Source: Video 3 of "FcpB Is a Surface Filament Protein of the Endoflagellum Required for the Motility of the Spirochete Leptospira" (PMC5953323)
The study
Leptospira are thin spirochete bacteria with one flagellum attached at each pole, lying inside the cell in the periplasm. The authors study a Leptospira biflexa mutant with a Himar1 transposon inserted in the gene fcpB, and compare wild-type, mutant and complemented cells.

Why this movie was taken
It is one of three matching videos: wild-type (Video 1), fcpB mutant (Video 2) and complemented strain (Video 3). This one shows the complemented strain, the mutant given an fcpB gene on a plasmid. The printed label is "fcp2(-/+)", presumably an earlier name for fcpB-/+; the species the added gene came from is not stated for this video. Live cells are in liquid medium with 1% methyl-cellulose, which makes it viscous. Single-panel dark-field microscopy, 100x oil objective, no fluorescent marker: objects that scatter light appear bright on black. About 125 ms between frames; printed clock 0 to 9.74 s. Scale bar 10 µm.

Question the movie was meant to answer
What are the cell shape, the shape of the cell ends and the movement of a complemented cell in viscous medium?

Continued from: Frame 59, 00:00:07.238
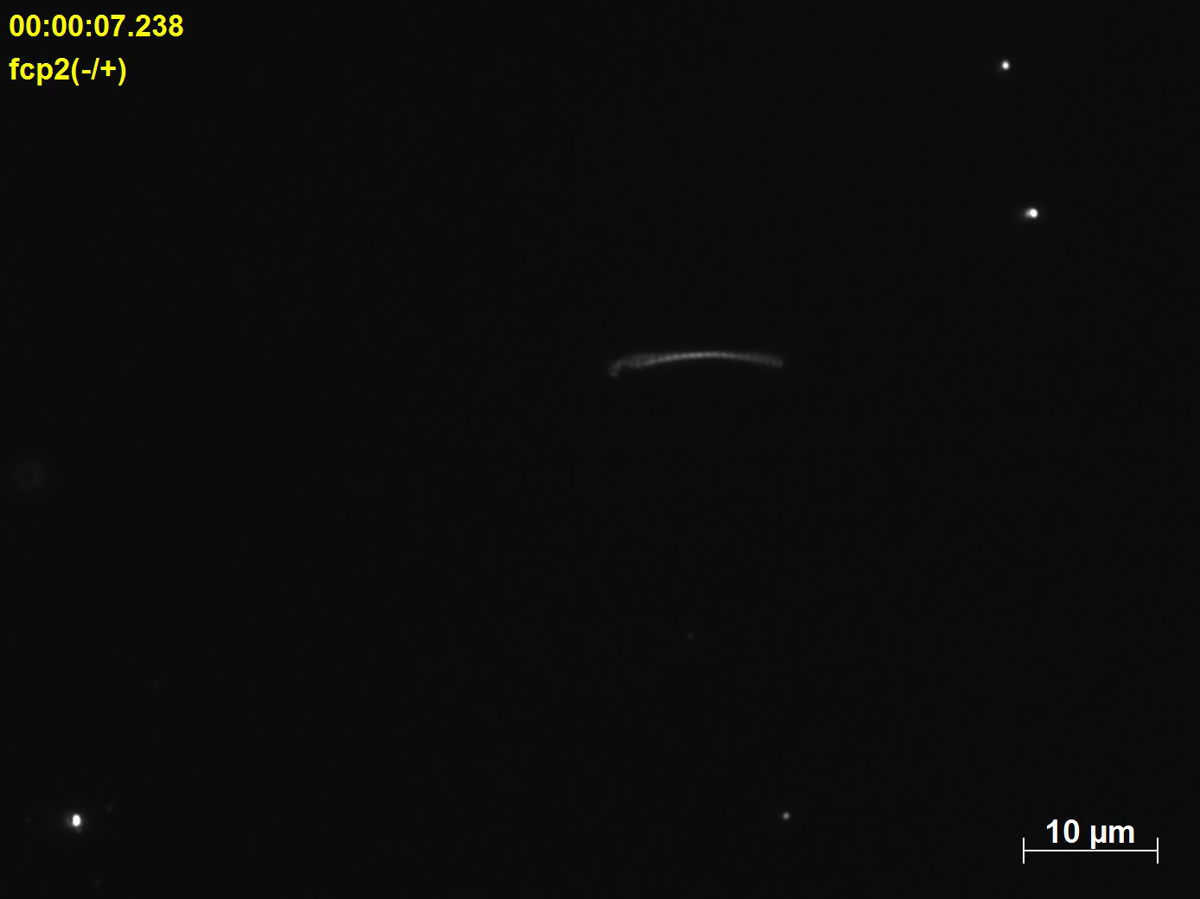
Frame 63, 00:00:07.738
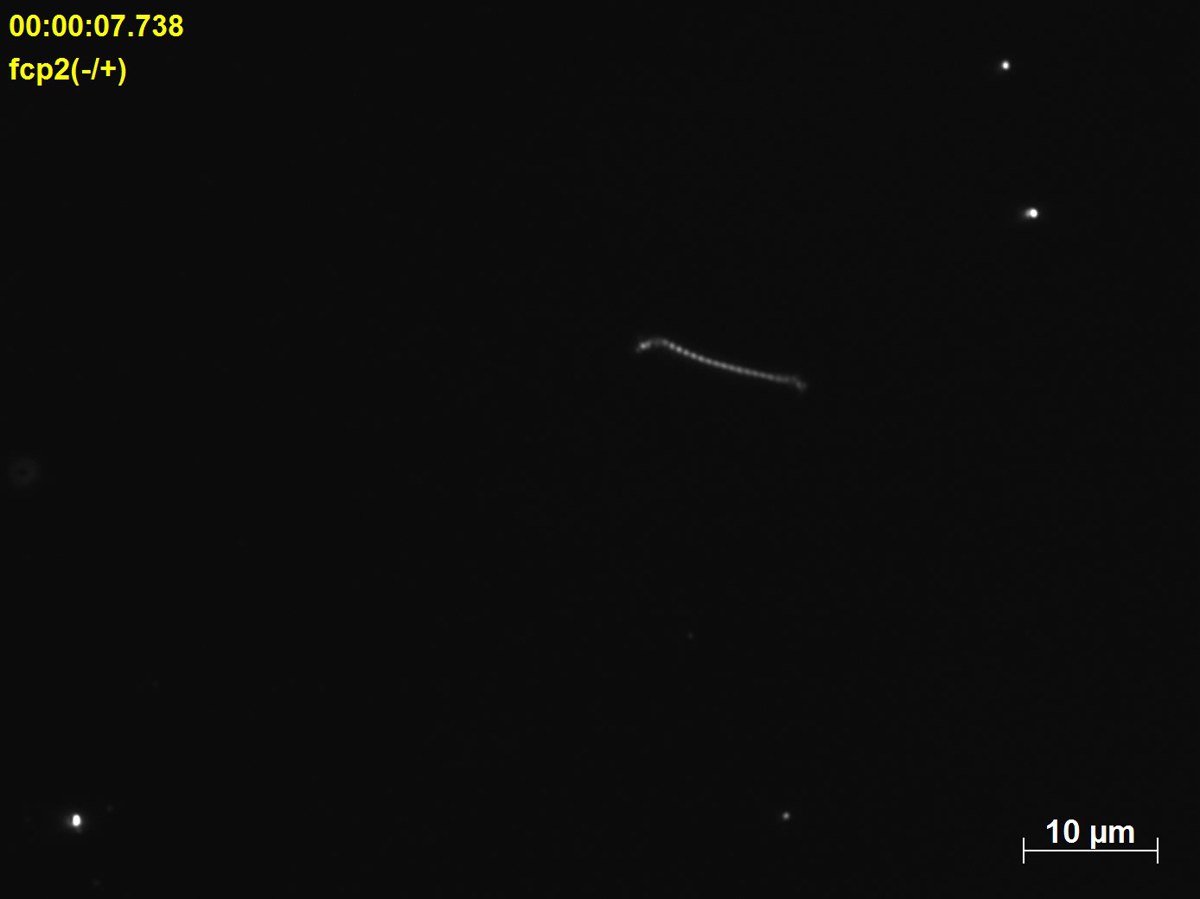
The cell pauses in a hook–hook state, then resumes travel in the same direction, probably because the leading motor briefly changes rotation sense and then returns. At 7.36 s both ends are bent but smeared. By 7.49 s they are crisp hooks on opposite sides of the body, and over these two frames the cell moves no more than about 0.2 µm. By 7.61 s the front is a striated spiral again and the rear still a hook, and the cell has jumped about 1.4 µm, roughly 11 µm/s. At 7.74 s the front tip is bent once more and the last step is only about 0.5 µm. Stopping with matched hooks and surging once one end becomes a spiral again supports the two-motor picture.

The rear hook stays on one side from 7.49 to 7.74 s, which suggests slower gyration or sampling near whole turns, and the body's coils become distinct again. The axis swings by about 20° and bows, probably as drag on the bent ends steers the cell.

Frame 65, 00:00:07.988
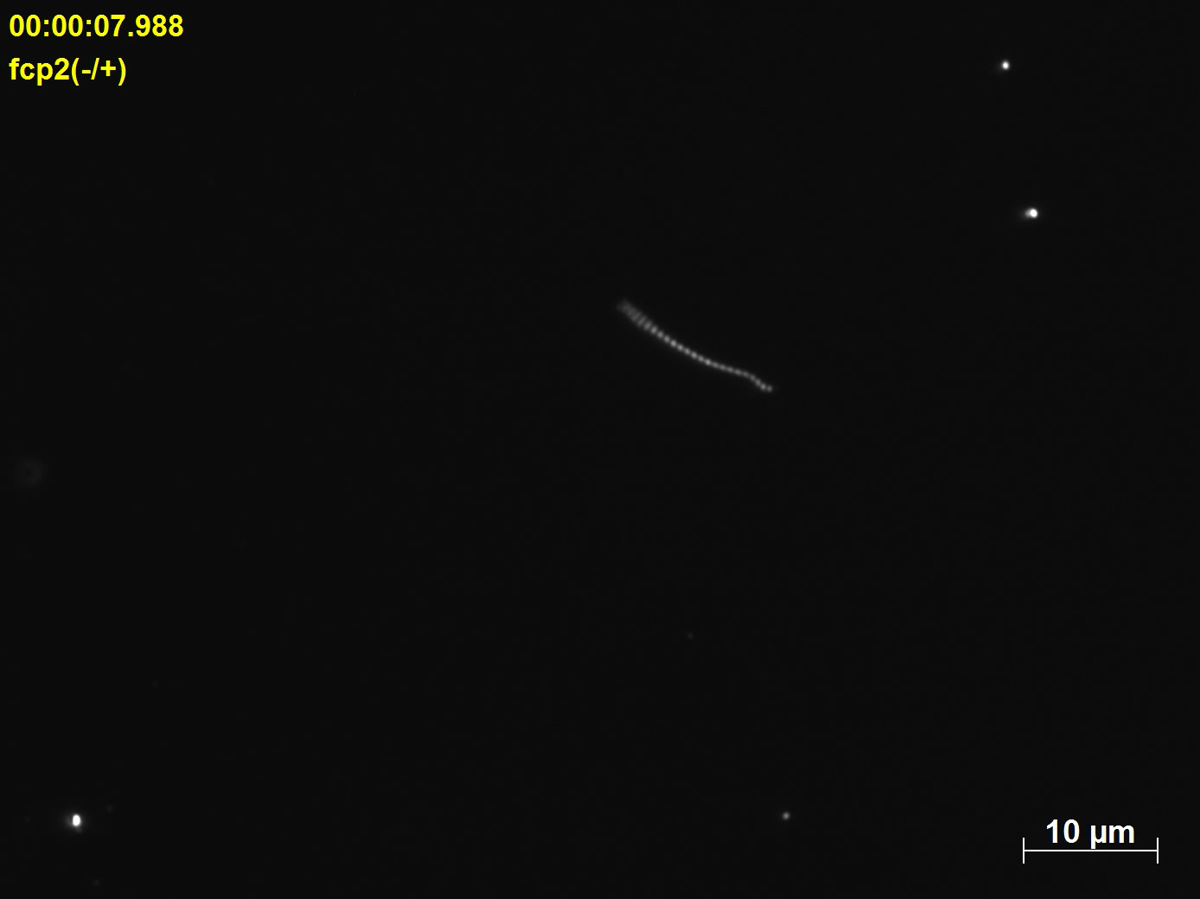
The cell swaps its end shapes and sets off toward the end that carried the larger hook at 7.74 s. This is apparently another reversal, probably made when its polar motors switched rotation sense. By 7.86 s that hook has opened into a broad, striated spiral and the body has moved about 1.8 µm toward it, roughly 14 µm/s over that frame. The loose particle drifts about 0.5 µm the opposite way, so this is propulsion.

The rear end is striated and slightly splayed at 7.86 s, then forms a sharp, shallow hook with resolved coils at 7.99 s. It may have completed its switch later than the front, or its gyration may have slowed. Mid-body travel falls to a few tenths of a micrometre in this second step despite the clear spiral–hook form, again showing that end shape alone does not set speed. The axis turns by about 15° and bows, probably as lateral drag redirects the ends, while the coils persist.

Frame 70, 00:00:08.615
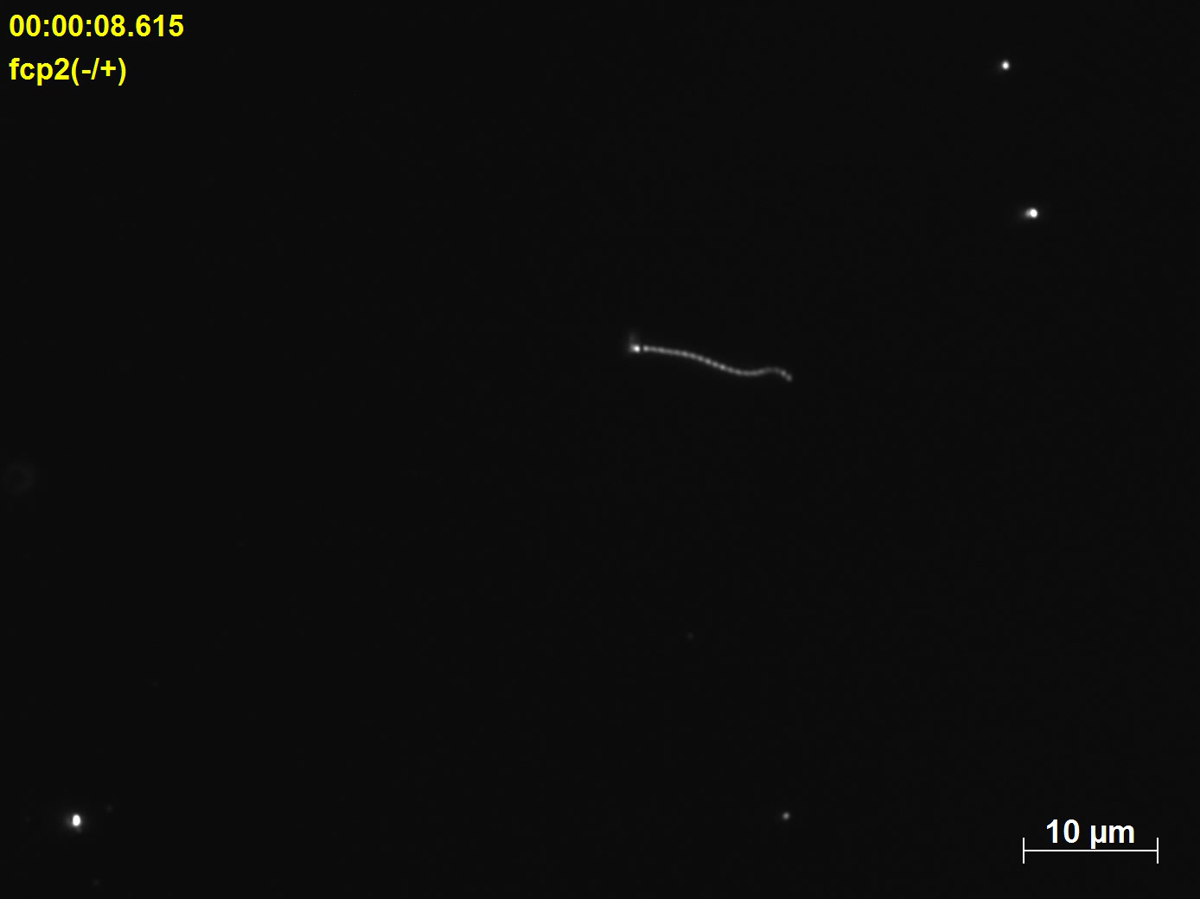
The cell mostly turns its ends without running, probably because its two polar motors spend most of this interval in combinations whose thrusts nearly cancel. By 8.11 s the leading spiral has bent into a hook and the midpoint has slipped roughly 1 µm back toward the other hooked end, so the brief push of the last note did not continue. The spiral returns at 8.24 s, but by 8.37 s both ends are crisp hooks on opposite sides of the body. After that first slip, each step is no more than about half a micrometre. The loose particle drifts slightly the opposite way, so flow does not explain the small net backward creep.

The rear hook crosses to the other side by 8.37 s and back by 8.62 s. The former front hook shrinks to a bright spot with a faint side projection, as expected if it gyrates toward the line of sight. The body rotates by about 20° and ends in an S, its coils intact, probably because it flexes under forces from its ends.

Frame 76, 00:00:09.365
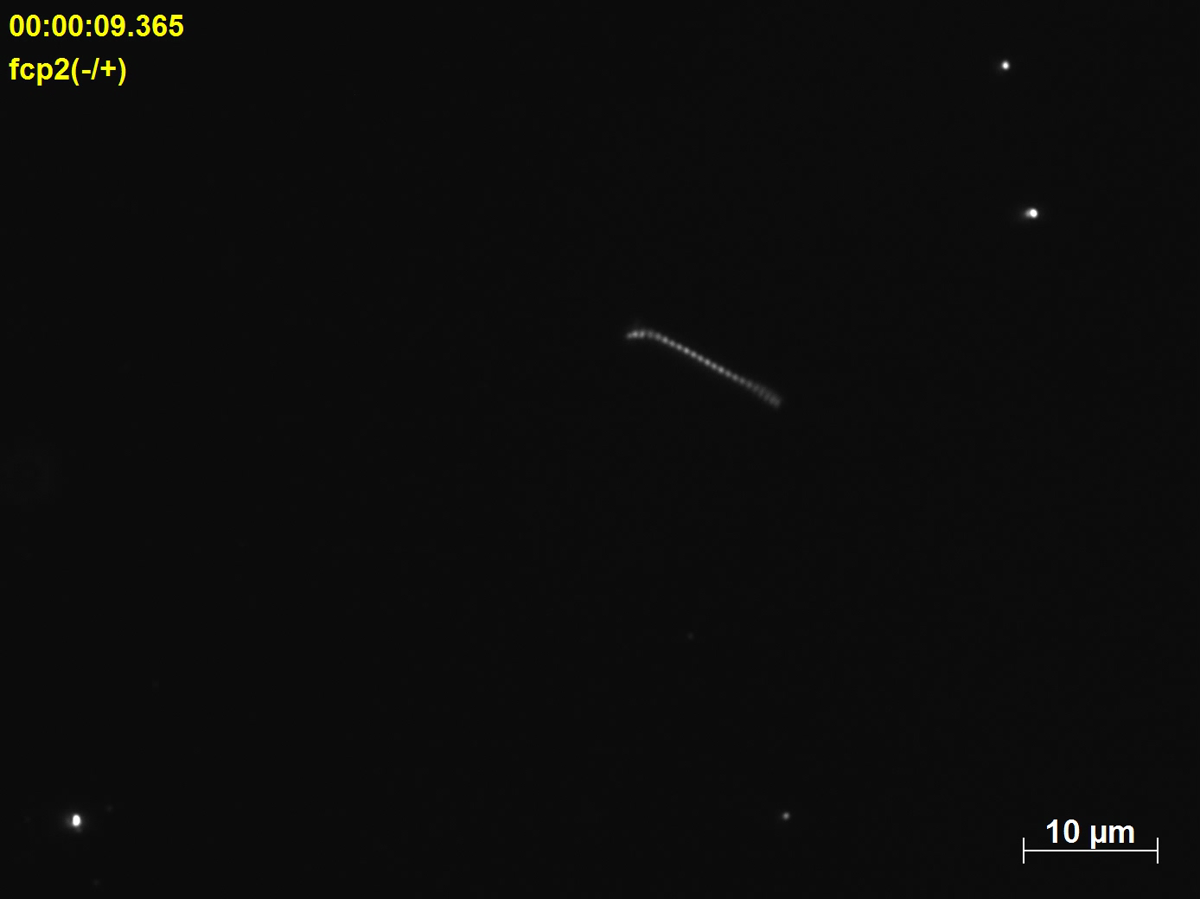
The cell makes a short run and then reverses, probably because its two polar motors regain opposed rotation roles and later both switch. The end that had foreshortened to a bright spot opens into a broad, striated spiral by 8.74 s, and the cell moves off behind it, fastest just before 8.87 s (about 1.3 µm in one frame, roughly 10 µm/s). It then stalls until 8.99 s despite keeping its spiral–hook form, so end shape again does not set speed.

The rear hook crosses the body axis by 9.12 s, thickened and doubled. That could be gyration or the first sign of switching. By 9.24 s the shapes have swapped: the old leader is a crisp hook and the old rear is splayed. Backward travel is only about 0.5 µm at first, then about 1.4 µm in the last frame, so thrust may build after the swap. The blurred loose particle drifts only about half a micrometre overall, so both runs are mainly propulsion. The S-shaped body straightens and tilts by about 15°, keeping its coils.

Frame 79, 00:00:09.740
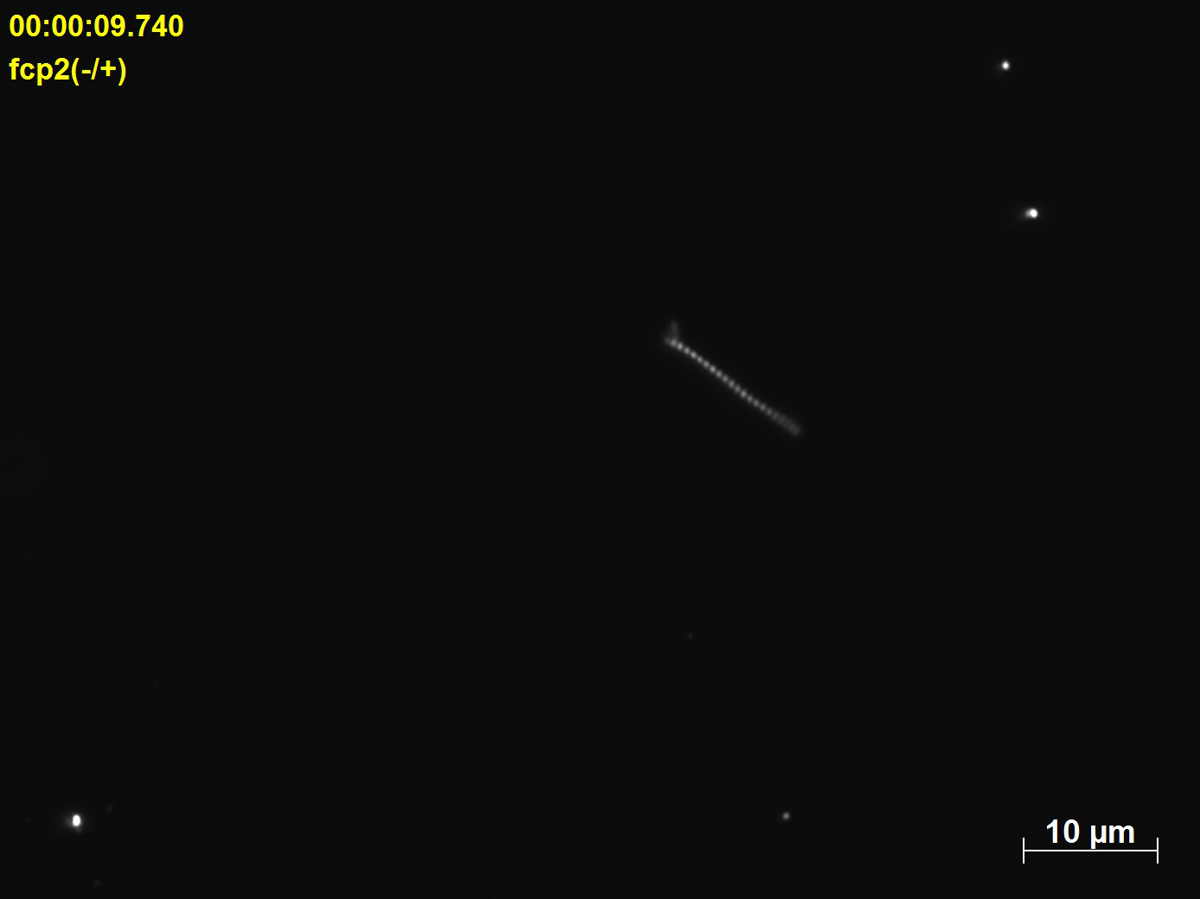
The cell keeps running toward the end that became the leader in the last reversal, so its polar motors are probably holding the new pair of rotation senses. The front stays a broad, striated spiral and the rear stays bent, yet the front advances only about 0.3 µm by 9.49 s, then a little over 1 µm in each later frame, roughly 9–10 µm/s. The blurred loose particle drifts under 1 µm the opposite way, so this is propulsion. The rear hook shortens to a bright base with a faint stub, then projects steeply on the other side of the body, as expected from gyration. The axis turns by about 10°, its coils intact.

Over the whole movie, this complemented cell keeps a regular helix, forms spiral and hooked ends, and swims and reverses in viscous medium. That fits restored flagellar function, but one cell cannot show full rescue without the wild-type and mutant comparisons.

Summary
A Leptospira cell swims by turning two periplasmic flagella, one per pole. From other work, the curved, coated filaments bend the ends, which gyrate while the helical body counter-rotates. Here a cell about 13 µm long keeps regular coils about 0.6 µm apart while its ends repeatedly change shape. It mostly travels with a broad spiral in front and a hook behind. At first it shuttles back and forth (0–2.5 s), with hook–hook pauses at 0.49–0.74 and 1.24–1.36 s and a double reversal at 2.11–2.49 s. It sets off the other way by 2.99 s and runs at about 12 µm/s until 3.24 s. Further swaps come by 3.99, 5.49 and 9.24 s, with shorter back-and-forth moves at 6–8 s. Single steps reach about 15–17 µm/s, but stalls are common, as at 6.11–6.36 and 7.36–7.49 s. Specks stuck to the glass stay fixed, and a free particle about 50 µm away only jitters irregularly, so the travel is propulsion rather than stage movement or steady drift, although flow right beside the cell is not measured. Because runs are short and oppose each other, the cell ends only about 1 µm from its start. The motors' rotation is inferred, not seen.

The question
The complemented cell is a slender, regularly coiled helix that flexes without losing its coils. Its ends are bent and mobile, forming hooks or striated, spiral-like flares. In viscous medium it swims, stalls and reverses. The movie shows this clearly for one cell: spiral and hook appear together at 0.00, 3.24 and 9.74 s, less sharply at 4.99 and 7.24 s, and runs at 2.99–3.24 and 4.74–4.99 s show propulsion. In the matching videos, the wild-type cell forms similar hooks and flares, moves up to about 1.6 µm per frame and relocates by about 27 µm. The mutant cell bends its ends less sharply, moves at most about 1 µm per frame and relocates by about 2 µm. The complemented cell resembles wild-type in end shape and step speed (up to about 2.2 µm per frame) but not in net travel. With one cell per strain, full rescue is only partly answered. At 125 ms per frame, gyration rate, handedness and true spiral shape are unresolved.

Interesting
First, end shape sets direction better than speed. The spiral end leads in nearly all steps longer than 1 µm; the clearest exception, at 2.61–2.74 s, may hide a switch between frames. Yet the spiral–hook form stalls at 5.11–5.24 s and runs fast at 3.11–3.24 s. Motor speed or body slip may vary. I am fairly sure of the mismatch, not its cause. High-speed imaging of body rotation and travel across methyl-cellulose concentrations would separate these.

Second, the ends sometimes seem to switch separately, giving hook–hook stalls (0.49–0.74, 1.24–1.36, 6.11–6.36 and 7.49 s) and an apparently staggered swap at 3.74–3.99 s. Whether the two motors are coordinated is an open question, and reversals are known to be more frequent in viscous media (PMC8837006). I am moderately sure, since a blurred gyrating hook can mimic a spiral. Imaging at several hundred frames per second, comparing wild-type with chemotaxis mutants, would test this.

Third, the axis turns through about 180° overall, through 3.24, 4.99 and 7.24 s, while the cell barely relocates. Asymmetric drag on the ends could reorient it; local flow or a nearby surface might contribute. I am fairly sure of the turn, not its cause. Tracking many cells at known heights from the glass would test the cause.

